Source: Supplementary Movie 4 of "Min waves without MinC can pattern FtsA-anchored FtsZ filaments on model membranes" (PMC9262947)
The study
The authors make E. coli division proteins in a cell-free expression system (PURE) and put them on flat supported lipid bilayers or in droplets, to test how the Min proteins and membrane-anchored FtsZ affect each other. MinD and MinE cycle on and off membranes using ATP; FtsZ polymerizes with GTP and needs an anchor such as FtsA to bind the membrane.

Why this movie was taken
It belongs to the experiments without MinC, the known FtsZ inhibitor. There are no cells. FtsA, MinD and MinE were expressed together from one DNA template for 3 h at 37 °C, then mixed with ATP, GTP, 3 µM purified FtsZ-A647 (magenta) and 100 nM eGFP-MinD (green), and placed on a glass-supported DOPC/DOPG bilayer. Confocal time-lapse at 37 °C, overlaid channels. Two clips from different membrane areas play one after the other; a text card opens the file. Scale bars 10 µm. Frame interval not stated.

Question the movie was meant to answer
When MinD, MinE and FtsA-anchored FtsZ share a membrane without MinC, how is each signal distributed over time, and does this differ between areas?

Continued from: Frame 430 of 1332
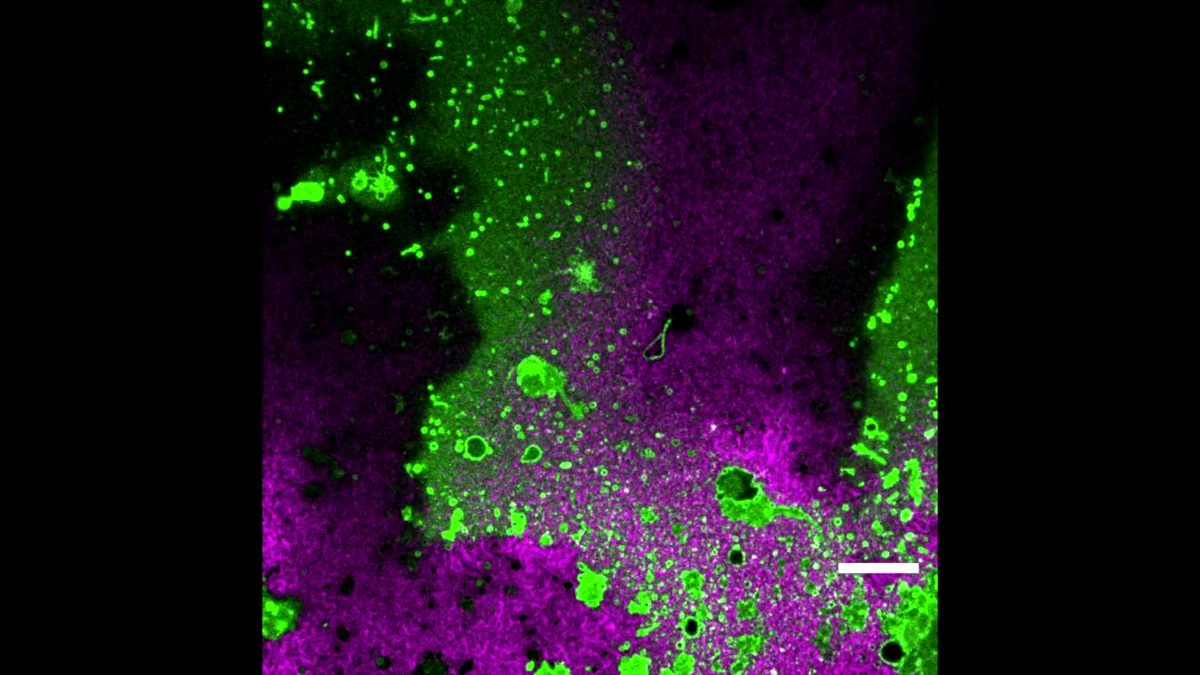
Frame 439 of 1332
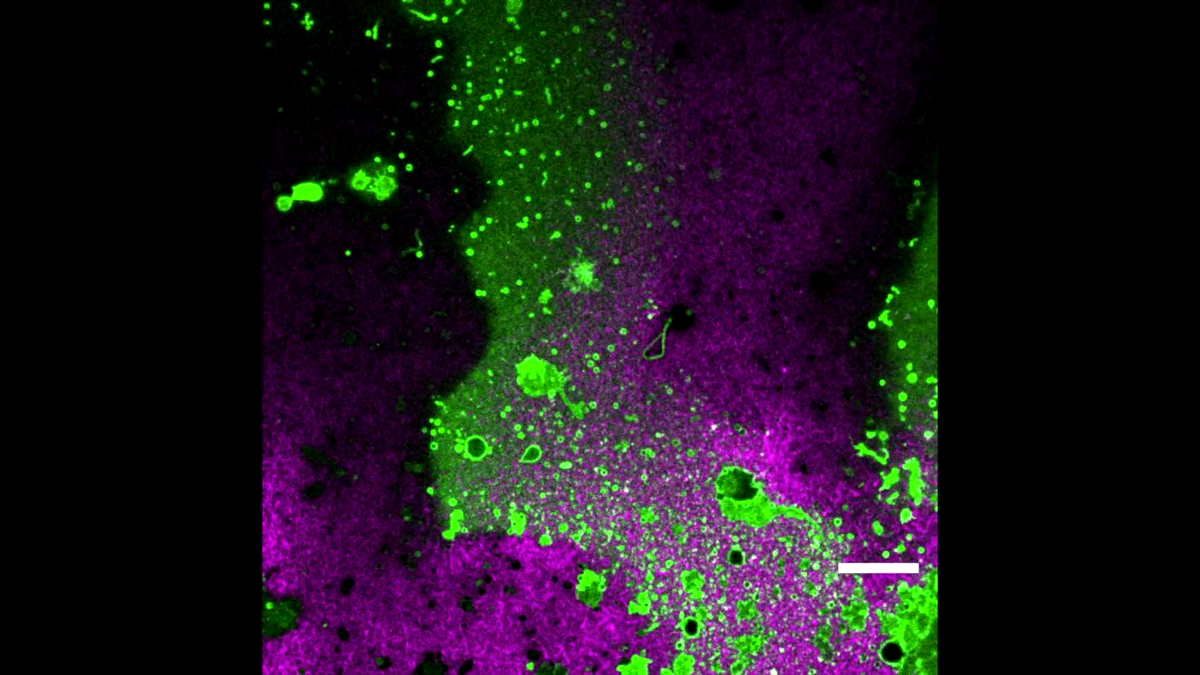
MinE-driven release continues behind both Min waves, with little new FtsZ displacement over this short step. Both rears advanced about 2–5 µm, while the second wave's diffuse front crept forward, lighting small vesicles beside the FtsZ-free patch with the looped tubule.

The bilayer and its attached structures release MinD at different times. The halo around the large cluster vanished while the cluster stayed bright. Most small vesicles behind the upper rear dimmed, and an FtsZ-free patch on the lower membrane lost most of its MinD without gaining FtsZ. Stronger retention probably reflects local lipid shape or layering, although stacked membrane could also simply hold more MinD.

At the first wave's lower tip, MinD haze and tiny lit vesicles thinned, leaving FtsZ-A647 mesh at once, with no empty strip. The filaments there survived co-occupancy. Along the lower membrane MinD has reached densities similar to those over cleared membrane, staying only slightly less long, so the thick mesh itself probably resists displacement. The nearby bright FtsZ patch also persists. Where MinD had been dense over thin mesh, the membrane just vacated is still nearly FtsZ-free.

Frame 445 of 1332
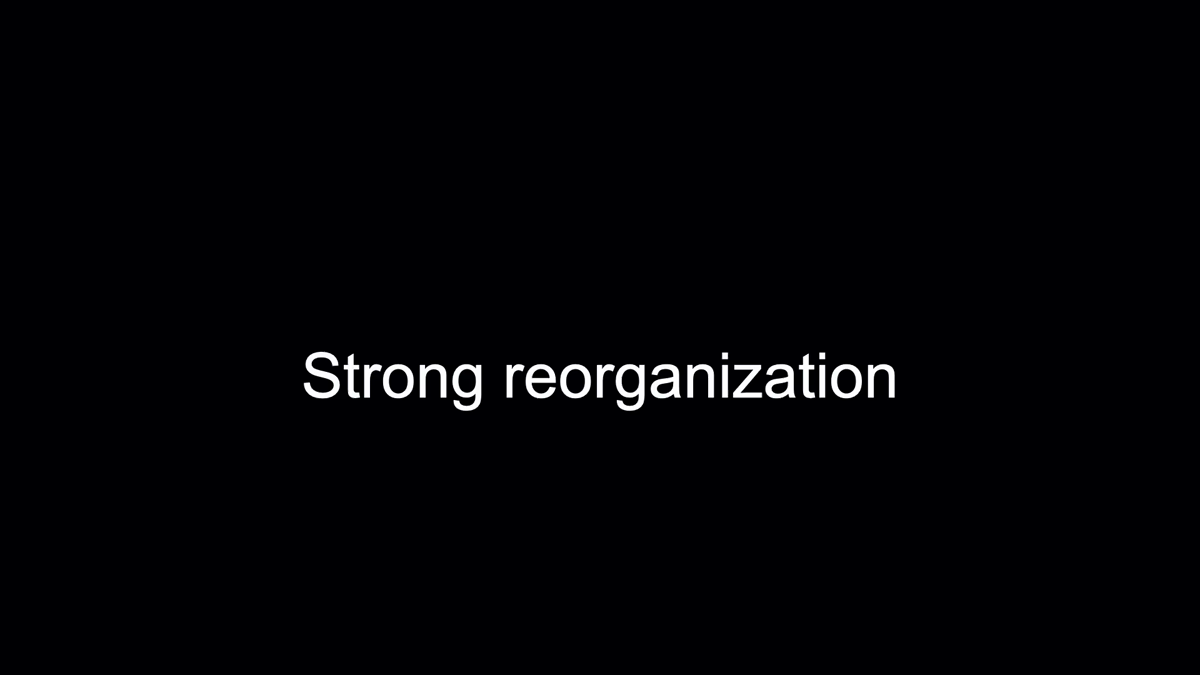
The proteins' behaviour cannot be followed over this step. A card, again reading "Strong reorganization", replaces the membrane, so the loss of both signals is an edit and not MinD release or FtsZ disassembly. At the last view, both Min waves were still running and FtsZ was still rebuilding, so the system had not reached a steady state.

In the area seen so far, MinD bound over FtsZ, FtsZ fell as MinD accumulated, and filaments re-anchored after MinE-driven release. The outcome followed the mesh already there: thin FtsZ fell to roughly a tenth, whereas dense FtsZ kept about 70% under comparable MinD. In earlier MinC-free work, bundles likewise resisted MinDE waves better than short filaments, which are more transiently anchored [PMC6823393]. Competition for membrane between MinD and FtsA-anchored filaments remains the likeliest cause, but I have not shown whether FtsA leaves along with FtsZ.

The repeated label may introduce a replay or another area. If the same lipid structures and wave positions return, it is the same recording and not a new Min cycle or independent support. A different area would test whether dense FtsZ again resists displacement.

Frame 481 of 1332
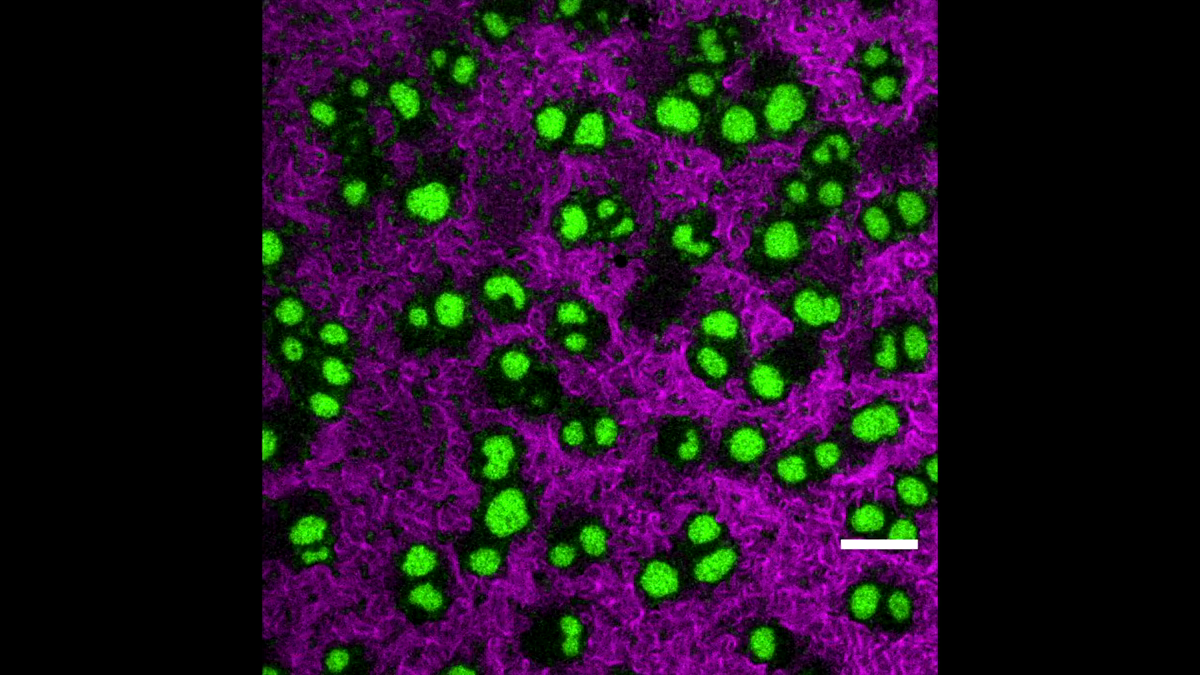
This is a different membrane area, not a replay, and here MinD and MinE have organized into many compact islands instead of broad waves. Each eGFP-MinD island is only about 2–6 µm wide, and FtsZ-A647 forms a continuous mesh of fine, curved filaments between them, so segregation without MinC holds in a second pattern.

Nearly every island has a rim, roughly 1–2 µm wide, poor in both proteins. Simple contact competition would bring FtsZ up to the MinD edge. The rim is therefore probably membrane that MinD vacated before FtsZ returned, or membrane held by unlabelled MinE. Several larger FtsZ-poor patches hold little MinD and may mark islands that recently vanished, although lipid defects are possible.

Many islands are paired, dumbbell-shaped or crescent-shaped, suggesting splitting, merging or partial MinE-driven release. One frame cannot distinguish these or show whether the islands are stable. If they are dynamic, FtsZ should fill old rims and leave newly occupied membrane.

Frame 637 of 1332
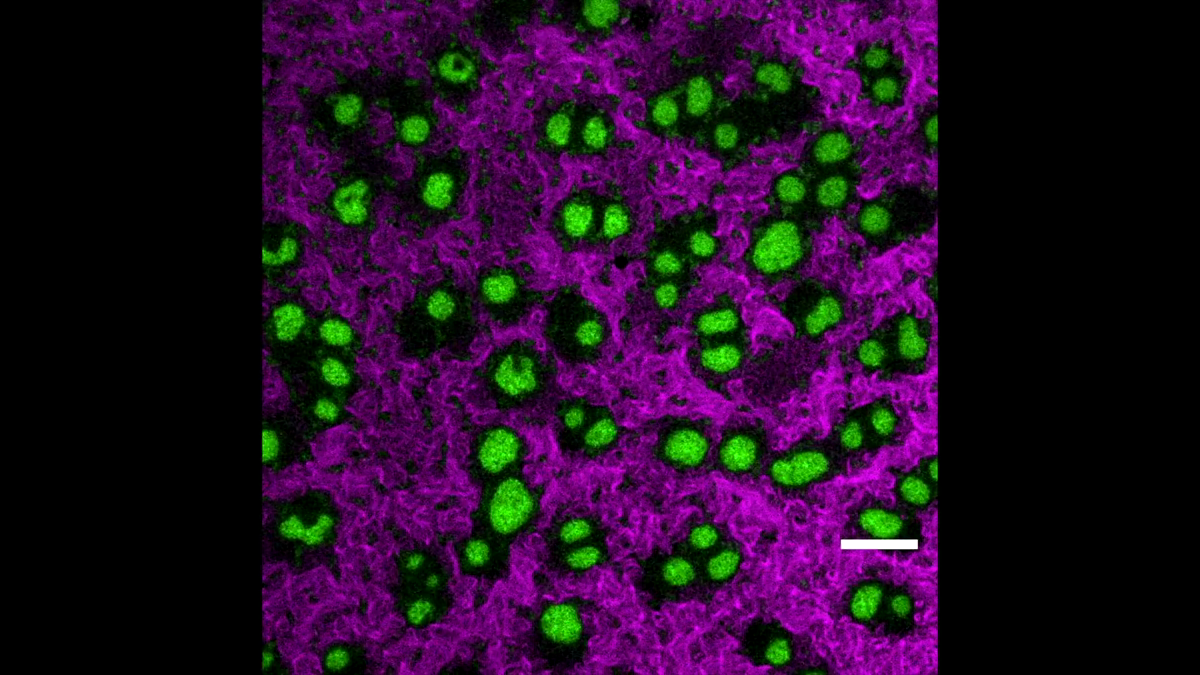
MinD and MinE keep cycling in this area, but each cycle stays within its own FtsZ-poor pocket. MinD islands grow, become indented and split, or shrink to fragments: below the lasting bright FtsZ patch's left edge, a pair gave way to one island that shrank, regrew and divided in two again. The crescents and dumbbells therefore include stages of uneven MinD release, probably driven by MinE, rather than fixed shapes.

FtsZ fills in where MinD fails to return. The island beside the bright patch broke up and disappeared, leaving a nearly empty pocket that slowly gained dim FtsZ mesh; the older central gap also filled. This identifies both as recoverable membrane, not permanent defects.

Most pockets persist, probably because MinD reoccupies them before FtsZ can rebuild, but losses are not fully replaced: islands fall from nearly 80 to under 70 and their coverage from about 14% to 12% of the membrane. Reoccupation could explain many rims, although rims around steadier pairs may also involve unlabelled MinE. The larger FtsZ network stays largely in place, so reorganization here is local, unlike the first area's sweeping displacement.

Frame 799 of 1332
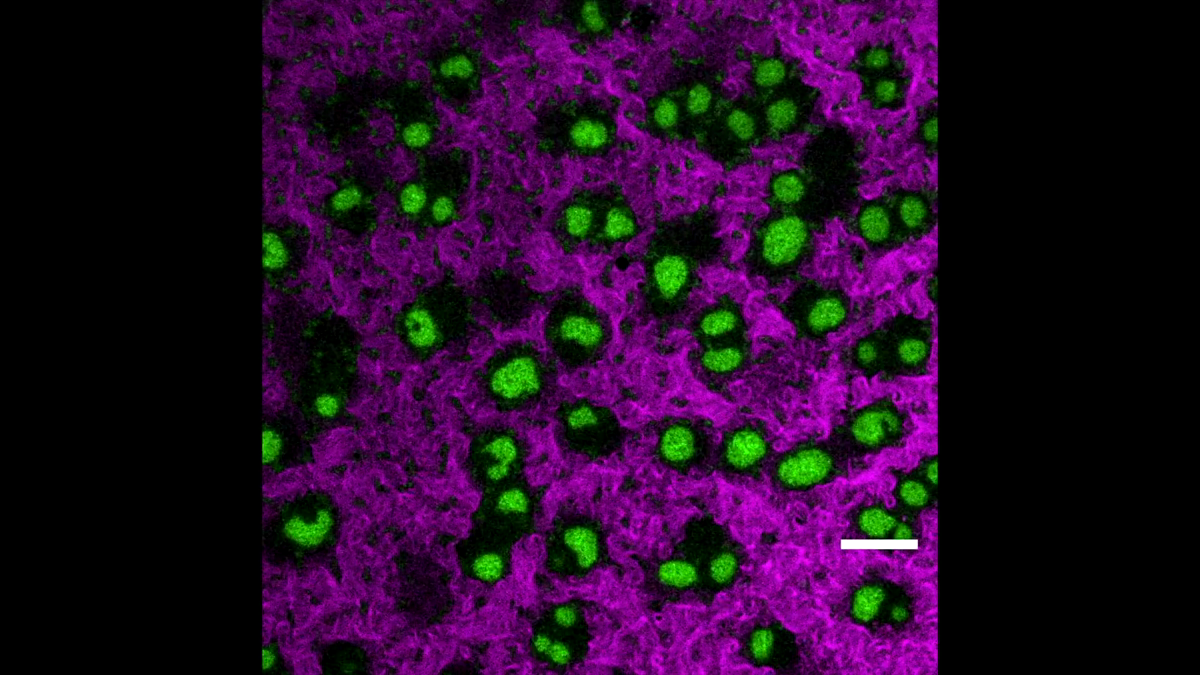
MinD and MinE drive repeated local pulses here, and FtsZ stays out as long as the pulses continue. In the horizontal row below the central pockets, two neighbouring islands shrank and regrew together about every 55 frames inside nearly fixed pockets. In the linked chain to their left, the middle island was large when the lower one was small, and the reverse, at a similar tempo, so MinD released from one site may supply its neighbour. The pair beside the bright FtsZ patch collapsed to one island, fragmented, regrew and split again, completing its longer sequence in roughly 170 frames.

Islands change size faster than FtsZ refills. About half of the FtsZ-poor rim had carried MinD within the previous 180 frames, whereas adjoining dense mesh had not, supporting my reading of many rims as recently vacated membrane. The other half needs another explanation, perhaps unlabelled MinE.

Several pockets lost their MinD, and the islands fell further, to about 56. One pocket in the lower left and one above the centre emptied, then slowly gained dim FtsZ mesh, while a more recently vacated pocket in the upper right is still nearly empty. FtsZ recovery therefore takes longer than one Min pulse, and the surrounding network keeps its layout.

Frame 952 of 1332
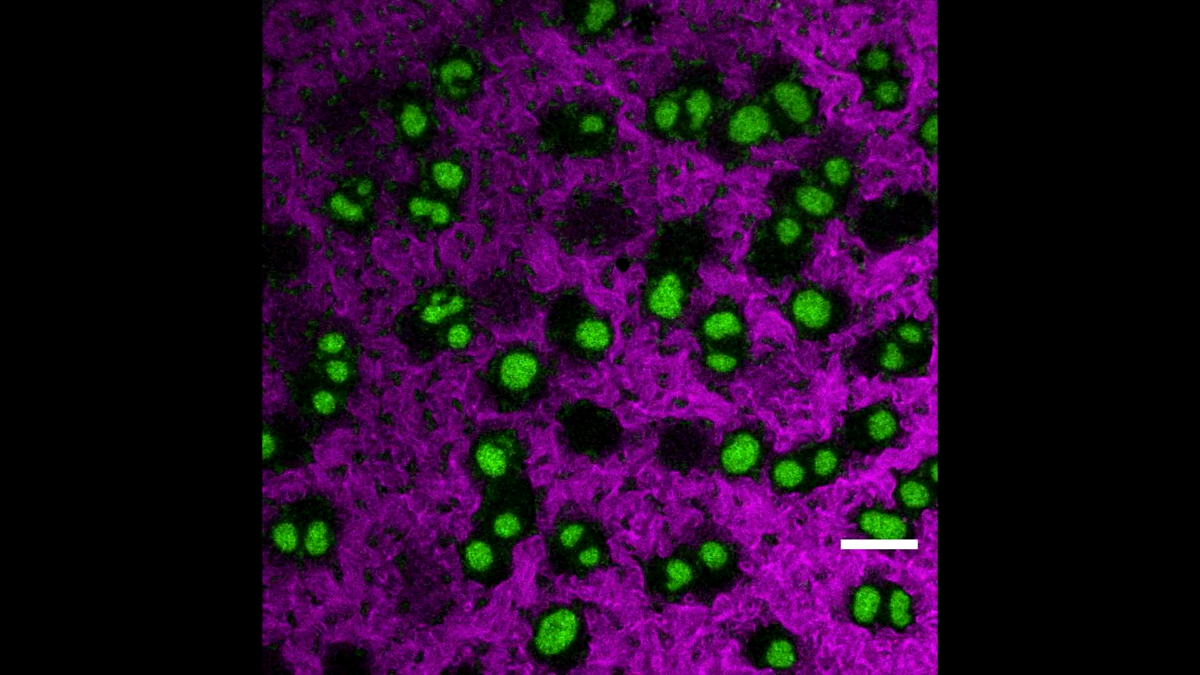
MinD and MinE keep pulsing, but the pattern is thinning: islands drop from about 56 to 49 and their coverage from roughly 10% to 8% of the membrane. Bleaching may contribute to dimming, but whole islands vanish. A pocket probably lasts only while enough MinD survives each release to restart binding. The stacked pair near the centre collapsed to a fragment, regrew as one island, fragmented again and re-formed a pair. In the row below it, one island broke up, regrew, became a crescent and vanished while its neighbour kept pulsing, so their earlier synchrony was not dependence.

FtsZ follows slowly. Pockets that lose MinD for good regain only about a third of the surrounding FtsZ-A647 level in 170 frames, three short pulses. The upper-central pair's pocket has only dim mesh; the pair lost near the right edge leaves a still nearly empty pocket.

MinD exploits this lag: an island chain shifted into the lower part of the vacated upper-right pocket while FtsZ refilled its upper part, and three islands now occupy a previously MinD-sparse pocket on the left. New MinD appeared almost only where FtsZ was already very low, not in intact mesh. Pockets are thus less fixed than I suggested, and FtsZ-poor membrane probably favours MinD's return.

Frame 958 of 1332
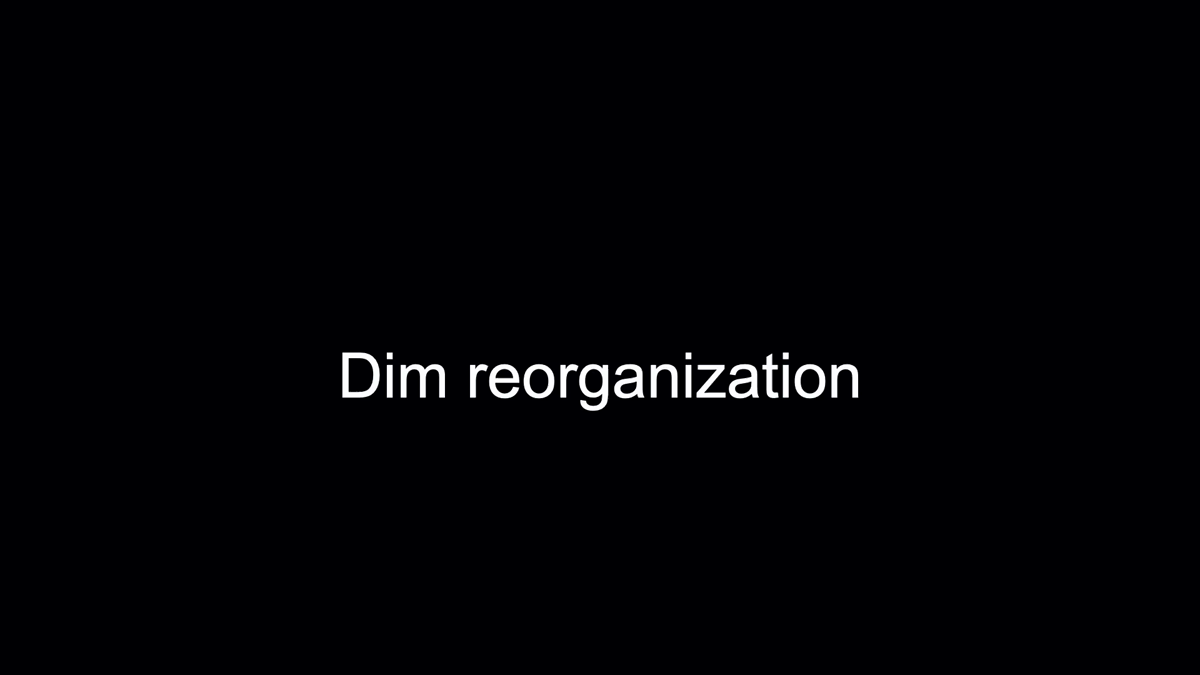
The system's progress cannot be followed over this step: a card reading "Dim reorganization" replaces the membrane, so both signals vanish through an edit and not through MinD release or FtsZ disassembly. At the last view nothing had visibly changed. MinD islands still occupied FtsZ-poor pockets, and two neighbouring vacated pockets below the centre held different amounts of FtsZ-A647, one nearly empty and one with dim mesh, so FtsZ was still rebuilding.

The card before the island area read "Strong reorganization", as for the waves. The authors therefore seem to class both by how far MinD clears FtsZ, not by how far its pattern travels; my contrast between local and sweeping displacement concerned only the latter.

The new label is not yet evidence. If dense mesh resists MinD, as in the first area's lower membrane, membrane with thick or firmly anchored FtsZ should show it only partly dimmed, with more overlap. Weaker or briefer MinD binding could give the same result.

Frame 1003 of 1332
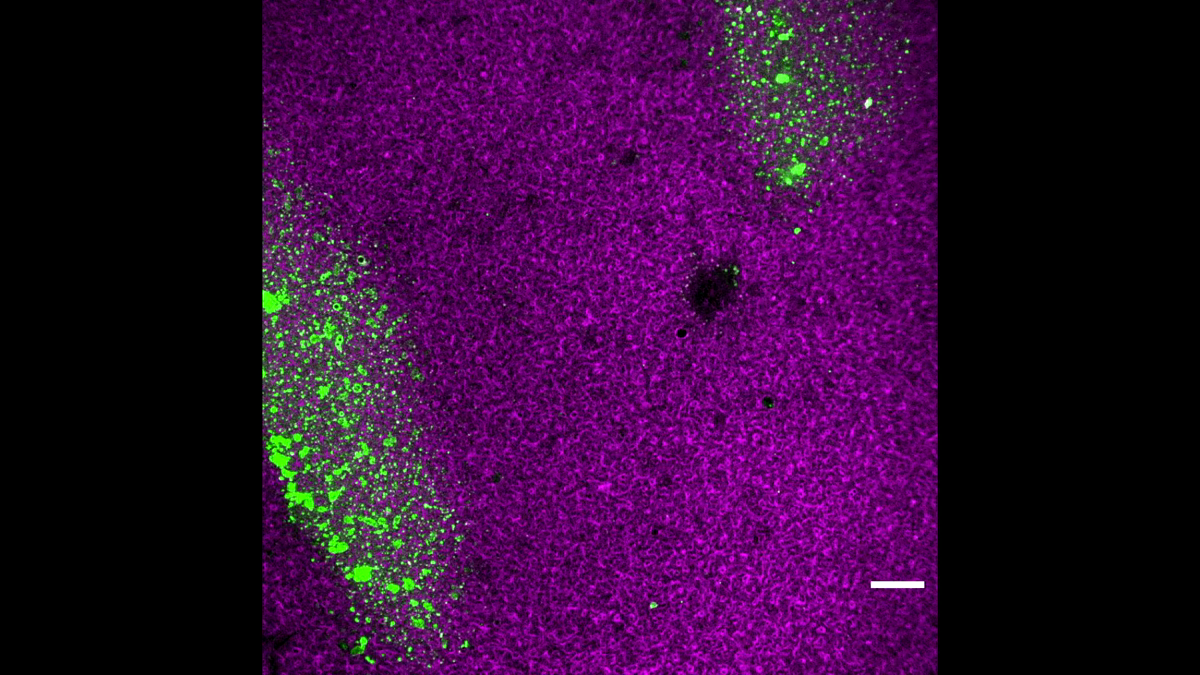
MinD and FtsZ largely share the membrane in this third area, as they did over the dense mesh of the first area. FtsZ-A647 forms a fine, nearly continuous mesh across the view and remains visible inside both MinD domains. There, eGFP-MinD sits mostly on dense dots, rings and clumps, probably attached vesicles, with only faint haze between them, resembling the sparse early fronts of the first area.

The larger domain, about 25–35 µm wide, thins gradually on one flank but ends sharply on the other along large MinD-rich structures. This suggests a wave with MinE-driven release at the sharp edge, although motion is not yet shown. FtsZ beyond that edge is dimmer but not absent, so any displacement was probably partial; uneven illumination could contribute.

Dense FtsZ may itself limit MinD binding, or MinD may bind too weakly or briefly here to clear it, so cause and effect remain open; brightness cannot be compared directly between areas. A patch roughly 10 µm wide lacks both proteins apart from MinD dots at its margin; MinD filling it later would argue against a membrane defect.

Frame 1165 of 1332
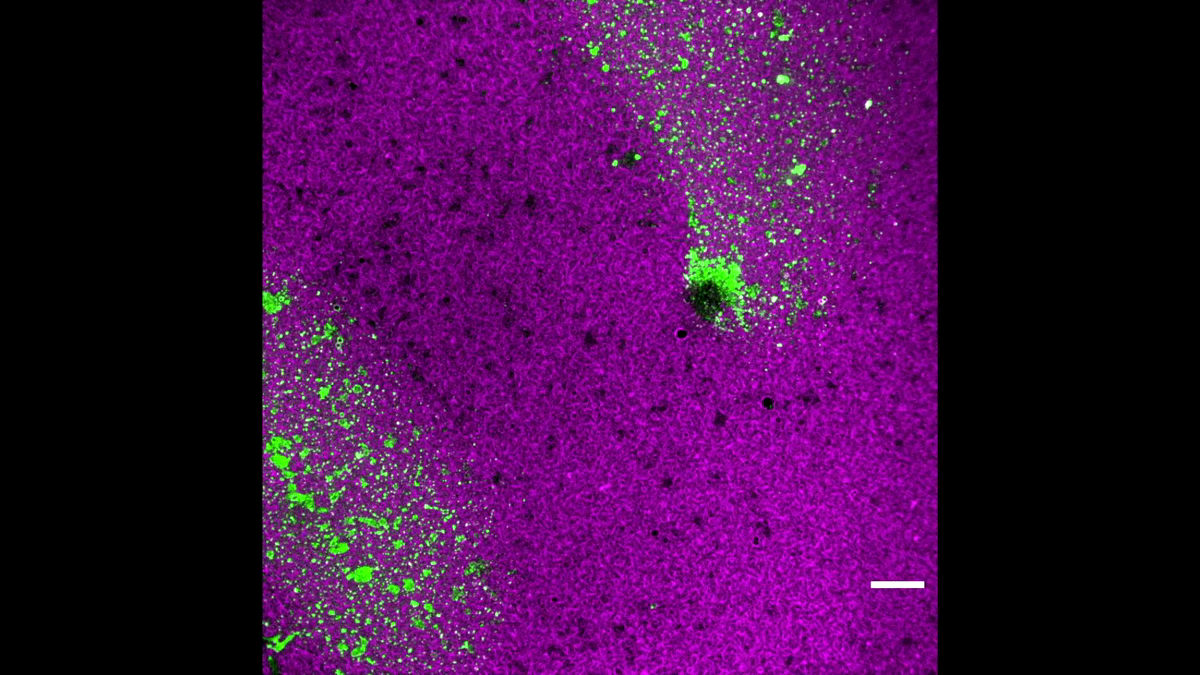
MinD and MinE run a full travelling cycle here, while FtsZ-A647 only dims, so a moving Min wave need not clear FtsZ. The large domain's sharp edge was indeed its rear: it swept roughly 80 µm behind the advancing front. Relative to unvisited membrane, FtsZ fell by only about 15% as MinD passed. Its mesh remained right up to this rear, without the broad empty strip seen in the first area.

FtsZ then brightened as MinD moved away, but the whole membrane, including parts MinD never reached, brightened by roughly a quarter or more over the same time. Most of that rise is therefore probably continued FtsZ accumulation, or detection drift, rather than recovery. The extra rise at sites MinD had left still indicates modest, partial displacement.

A following wave relit the same attached structures near the left margin. Between pulses these sites were FtsZ-free holes, so they bind MinD but exclude filaments. MinD haze between them thickened mid-pass, making weak binding alone a less secure explanation; firmer or denser FtsZ anchoring may also resist displacement.

The larger FtsZ-free patch filled partly with MinD when the front arrived, so at least that part contains membrane. MinD stayed out of the FtsZ-rich lower right, but whether FtsZ blocks it remains unresolved.

